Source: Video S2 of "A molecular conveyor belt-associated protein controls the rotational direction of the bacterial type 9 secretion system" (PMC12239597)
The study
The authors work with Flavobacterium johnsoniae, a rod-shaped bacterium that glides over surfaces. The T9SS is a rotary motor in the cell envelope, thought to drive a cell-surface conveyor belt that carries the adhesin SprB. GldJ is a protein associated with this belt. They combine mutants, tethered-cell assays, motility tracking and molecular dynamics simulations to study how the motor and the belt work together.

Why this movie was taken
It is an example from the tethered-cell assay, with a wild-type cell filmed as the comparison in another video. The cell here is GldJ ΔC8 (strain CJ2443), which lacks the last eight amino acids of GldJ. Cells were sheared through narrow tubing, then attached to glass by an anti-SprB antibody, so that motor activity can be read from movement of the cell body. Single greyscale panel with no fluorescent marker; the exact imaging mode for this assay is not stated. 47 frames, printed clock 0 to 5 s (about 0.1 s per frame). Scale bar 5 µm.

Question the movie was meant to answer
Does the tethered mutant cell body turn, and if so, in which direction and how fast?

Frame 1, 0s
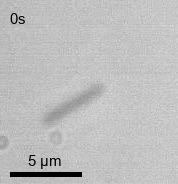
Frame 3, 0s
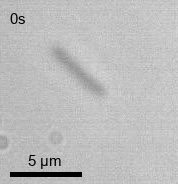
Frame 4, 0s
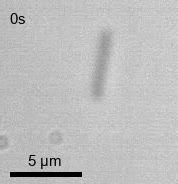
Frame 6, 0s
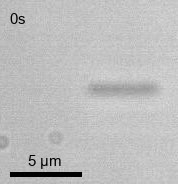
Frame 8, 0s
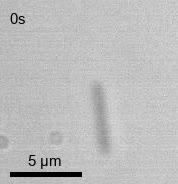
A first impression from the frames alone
The GldJ ΔC8 cell turns with one stable sign, clockwise as displayed, opposite to the wild-type control. Seen: about 4.9 turns, all with the same sign, at roughly 1 revolution per second, with no visible reversal even through the slow episodes. The notes record the study's wild-type tethered cell turning counterclockwise as displayed. Inference: losing eight C-terminal residues of GldJ may not weaken the motor so much as lock its output in the opposite sense. If so, the GldJ C-terminus would act as a direction setter, loosely like a flagellar rotor whose conformation decides how unidirectional stators engage it. An output that flips back and forth would mean lost control of direction; this cell instead looks locked. One cell cannot establish that.

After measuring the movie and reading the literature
Trimmed GldJ reverses motor spin, as already reported
One bacterial cell missing the last eight amino acids of the protein GldJ spins steadily clockwise in the movie while one normal cell spins counterclockwise, which is real but is the headline result of the paper the movie comes from.

Not testable here: complementation, image handedness, and rare switching. The only tethered movie of this mutant is one cell for five seconds.

Flavobacterium johnsoniae moves by driving a surface belt, carrying the adhesin SprB, with a rotary secretion motor. A cell held to glass by SprB is turned by its own motor, so the sense of body rotation reports motor output. The first reader saw that a cell lacking eight residues of GldJ turns clockwise, opposite to wild type, and proposed that GldJ's end sets direction and that the mutant is locked.

The observation holds. The mutant cell made 4.90 turns, 46 of 46 steps clockwise, slow steps included, at about 0.96 revolutions per second by the printed clock. The one wild-type cell made 10.48 turns, 54 of 54 steps counterclockwise. Mirrored frames reverse the measured sign. In Video S9, four of four segments turn as labelled, two each way.

One measurement went against my first argument. Image blur does not grow along the body or with speed, so sharpness cannot exclude temporal aliasing. The slow steps do so for the mutant; the wild-type movie has none and is slightly less secure.

It is not new. The reversal is the title, abstract and Fig. 1B of the source: 21 of 21 mutant cells clockwise, against two of about 33 wild-type cells. The legend of this movie says clockwise, 'locked' is the authors' word, and the proposed mechanism, including the flagellar comparison, is their Fig. 5G and Discussion. A review I opened reports earlier work in which the same truncation keeps secretion but nearly abolishes motility.

The interpretation is partly supported. The difference between strains is strong (p = 5e-13). Strict locking is not shown: zero of 21 allows about 13% counterclockwise motors, and does not differ from one of 16 (p = 0.43) or one of six (p = 0.22) in the evolved strains. The authors' argument that losing this minority abolishes gliding therefore rests on small numbers. My bar readings exceed the stated n by one in each panel of Fig. 1B, which does not change the conclusion.

Seen: the direction of the body. Not tested: that the GldJ end is the cause, or that ring shape is the mechanism. Belt remnants could contribute because cells are held through SprB; that is my inference.

Conclusion: a correct sighting of the published main result, in one cell, with caveats about the word 'exclusively'.

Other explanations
(1) Altered SprB or belt-fragment geometry sets the sign rather than the GldK ring: about 0.12, untested. For: tethering is through SprB; shear only 'potentially' disrupts the belt; the paper says the ΔC8 belt may be shortened or depolymerised, and SprB only oscillates in Fig. 3B. Against: GldK suppressors change the sign in a few cells, but 1 of 16 and 1 of 6 are not significantly different from 0 of 21. (2) Mirrored acquisition or display of one set: about 0.05. For: handedness is not stated. Against: wild type agrees with the earlier 90% CCW figure the paper cites; S9 contains both signs as labelled. (3) Temporal aliasing: about 0.01 for ΔC8 (slow steps same sign), about 0.03 for the wild-type movie (no slow steps; blur test uninformative). (4) This cell is from a clockwise minority: possible for one cell, not for 21 of 21. (5) Flow or Brownian turning: below 0.01, 46 of 46 steps one sign.

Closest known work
PMC12239597 (source, opened): same observation and same interpretation with n = 21 and 33; nothing new is left except the statistical caveat that 0/21 does not establish 'exclusively'. PMC9127263 (review, opened at passages): cites Johnston 2018 that cells lacking the GldJ C-terminal 8 residues have a functional T9SS but barely move, and Shrivastava 2015 for tethered rotation; the passages read give no direction for ΔC8. PMC11463627 (preprint of the source): tried, not in the open collection. PMC11087270 and PMC9195833 (flagellar switching): search entries only, not opened.

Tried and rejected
Rejected as causes: repeated frames (0 duplicates in either main movie or S1), moving pivot, pole ambiguity, sign error (mirror control), reversal hidden in slow steps (all clockwise). Dropped: my earlier argument that sharp images exclude aliasing; the blur measurement cannot decide it. Video S9 contains identical consecutive frames (51-53; then 104/105, 115/116 and every 11th to 203/204), which explain many zero steps; the axis tracker there also fails in places, so only its signs are used, not its turn counts. One-sided limits: Fig. 1B counts are read from bars.

